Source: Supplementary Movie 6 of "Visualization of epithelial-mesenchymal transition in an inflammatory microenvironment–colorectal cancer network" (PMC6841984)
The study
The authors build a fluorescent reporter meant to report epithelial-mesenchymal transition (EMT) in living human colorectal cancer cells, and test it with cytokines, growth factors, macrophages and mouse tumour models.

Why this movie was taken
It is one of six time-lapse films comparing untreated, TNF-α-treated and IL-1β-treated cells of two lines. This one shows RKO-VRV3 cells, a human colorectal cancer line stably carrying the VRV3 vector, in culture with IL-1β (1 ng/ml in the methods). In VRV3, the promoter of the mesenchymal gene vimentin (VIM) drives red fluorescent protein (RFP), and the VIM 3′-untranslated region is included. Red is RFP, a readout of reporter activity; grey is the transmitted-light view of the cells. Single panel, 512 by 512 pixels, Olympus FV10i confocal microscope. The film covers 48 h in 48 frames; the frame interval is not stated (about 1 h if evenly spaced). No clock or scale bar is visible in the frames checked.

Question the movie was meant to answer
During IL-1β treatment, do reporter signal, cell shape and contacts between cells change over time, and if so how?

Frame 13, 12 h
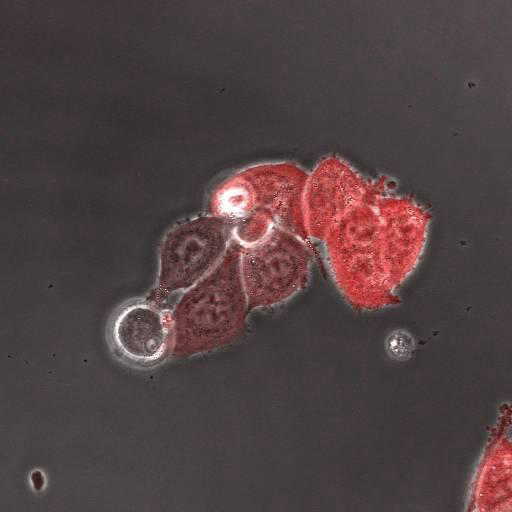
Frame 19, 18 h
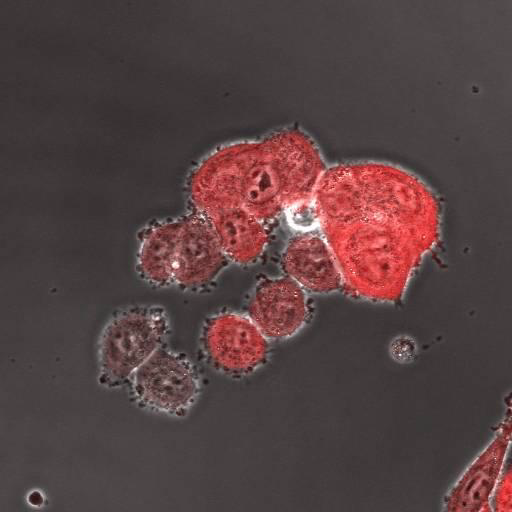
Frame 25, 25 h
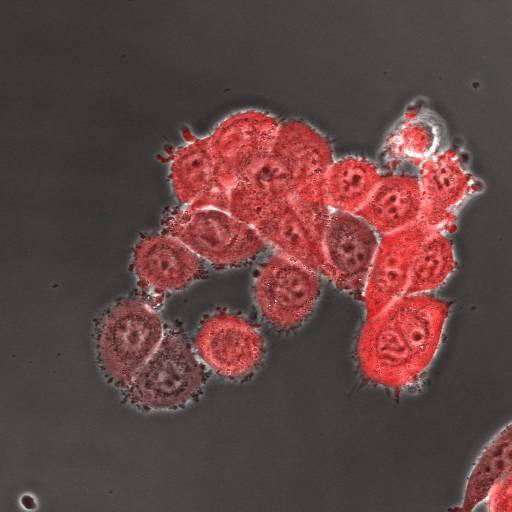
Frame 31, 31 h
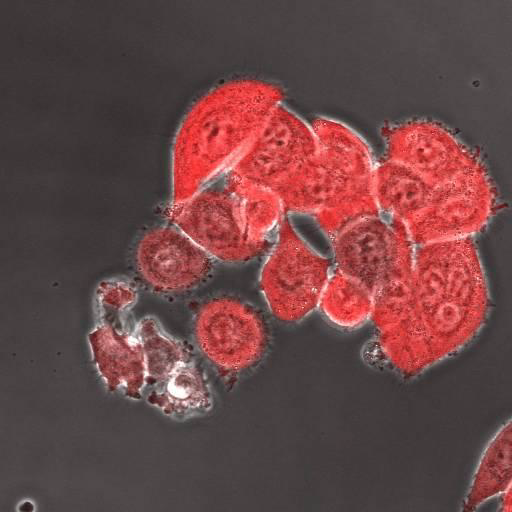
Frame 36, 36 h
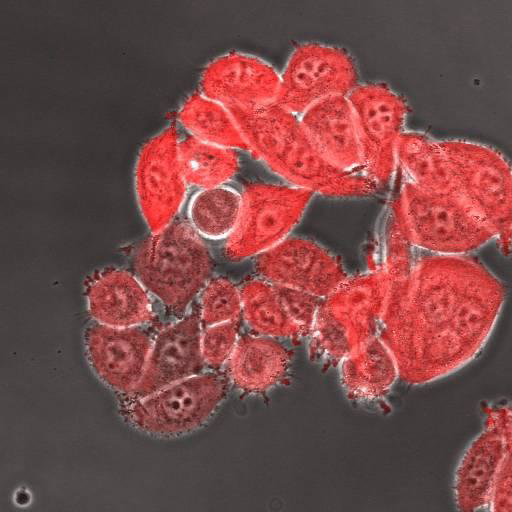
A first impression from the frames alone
Possible engulfment and later release of a dying cell by a dividing bright cell, just before its daughters rejoin. Seen: the isolated RFP-poor round body stays in nearly the same place for about 21 h. The rounding bright cell abuts it at 20 h, and it looks smaller and darker beside the dividing pair at 21 h. By 22 h a bright daughter covers the spot. At 25 h that cell holds a curled, double-looking internal profile. At 27 h refractile granules lie at its lower flank, and from 29 h to about 34 h a granular RFP-poor body sits at that edge. The daughters' border is lost between 25 and 26 h. Known: epithelial and tumour cells can engulf dying neighbours, and cell-in-cell structures have been reported to disturb host cytokinesis. Inferred: the cell may have engulfed the corpse, or crawled over it, and the corpse may have helped cause the failed division. The notes read the 25 h profile only as a nuclear defect.

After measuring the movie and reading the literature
Dead cell carried along, not clearly swallowed
A dead round body seems to vanish into a dividing cancer cell and come out hours later, but frame by frame it slides on and off the cell's edge, as dead bodies do in two other films, and nothing shows that it was swallowed or that it spoiled the cell's division.

Two things cannot be tested here: whether the body was ever inside the cell membrane (one focal plane, hourly, no membrane label) and whether a corpse alters division (too few events). What follows concerns one body and one cell.

The first reader saw a dead-looking body touched by a dividing bright cell, lost from view, then seen again at its flank, while the daughters rejoined. The proposal was engulfment, release, and perhaps a corpse-induced failure of division.

The body is real. It stays almost still until frame 20 and shrinks before anything touches it. The bright cell reaches it at frame 21. The long disappearance came from sparse frames. At full rate the body is mostly outside red cytoplasm in frames 22, 23, 25 and 28 and mostly overlapped in 24, 26 and 27. A body swallowed for hours should not keep reappearing at the edge. The curled profile at 25 h is nuclear, because the corpse is visible elsewhere in the same frame.

Tests for a vacuole did not decide. The red dip in frame 27 is affected by clipping. A ring score is high there, but is also high when the body is plainly outside. A brief pocketing at frames 26-27 therefore stays possible, at about 6%.

Carriage and overlap are ordinary in these cultures: 2 of 2 other RKO films examined closely show them, one untreated and one with TNF-alpha, where the body overlaps a cell in one frame and is outside in the next.

The border loss is measured: contrast falls by more than half between frames 25 and 26 and stays low. Whether it is true merging is inferred. Its link to the corpse is weak. Before any contact the same lineage divided into four pieces that became three cells, one with two nuclei. The failing border faces away from the corpse. In Movie 4, the one clear test, a cell divided with a corpse touching it and its daughters stayed apart. Against this, a corpse-bearing pair in Movie 5 loses its border in frames 16-20; the border shows again by 24-25, and the two may not be sisters. That case both weakens independence and warns that border fading can be only apparent.

The paper passages, Fig 2 and the supplement, including Supplementary Fig 5, do not report the event. The nearest opened paper shows mitosis-linked entosis with multinucleate hosts; here no internalisation is shown.

Conclusion: external carriage of a remnant (about 88%), beside a division failure that is probably independent (about 75%). Nothing new is established.

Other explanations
Fate of the body:
1. Brief pocketing and expulsion around frames 26-27, about 6%. For: full overlap and high ring score in frame 27. Against: ring score also high outside, clipped red, 2 of 2 other films show overlap and re-emergence.
2. Engulfment for several hours as proposed, about 1%. Against: 61-70% of the disc is outside red cytoplasm in frames 23, 25 and 28.
3. Body floats away and other debris arrives, about 5%. For: jumps of about 40 px between frames 26, 27 and 28; no marker of identity. Against: granular material found in every frame with similar look before and after.
Border loss:
4. Apparent only (overlap, tilt or defocus), about 20%. For: no membrane marker; in Movie 5 a faded border reappears. Against: ridge stays at intracellular level for three frames and nuclei share one outline.
5. Corpse causes division failure, about 5%. For: timing in 1 event and the unclear Movie 5 pair. Against: earlier abnormal cycle without contact, opposite side, 1 of 1 clear corpse-touching division in Movie 4 succeeded.

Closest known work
Nearest opened: PMC5505699 (passages). Adherent HCT116 and MCF7 cells undergo mitosis-linked entosis, and MCF7 hosts are more often multinucleate. Same: cancer cells, mitosis, multinucleation. Differs: a live mitotic cell is internalised there; here a mitotic cell touches a long-dead body and internalisation is not shown.
PMC6721694 (passages opened): cytokinesis failure, cell fusion and multipolar division in heat-stressed cancer cells. Same: ordinary explanation for this lineage. Differs: cell lines, heat.
PMC6695441 (abstract opening only): phagocytosis by normal tissue cells; internalisation shown there, not here.
PMC9816111 (abstract opening only): cell-in-cell structures with cytokinesis abnormalities in Pals1 mutant mice.
Left as new: nothing established.

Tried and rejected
Automatic texture tracking after contact (jumped to bright mitotic edges) and template matching across contact (scores near 0.5, unrelated places): both rejected, so positions were placed by eye. R-G as a vacuole test: rejected because red clips and colour is block-compressed. Ring score as a vacuole test: it finds two visible rings (56.3 and 46.9) but also the body when outside (37.5, 42.8), so it neither supports nor excludes a vacuole; my earlier use of 'no visible rim' as evidence is withdrawn. My earlier statement that full overlap lasted one or two frames and that frame 24 was outside is also corrected: frame 24 is mostly overlapped. No duplicated frame or brightness jump was seen.

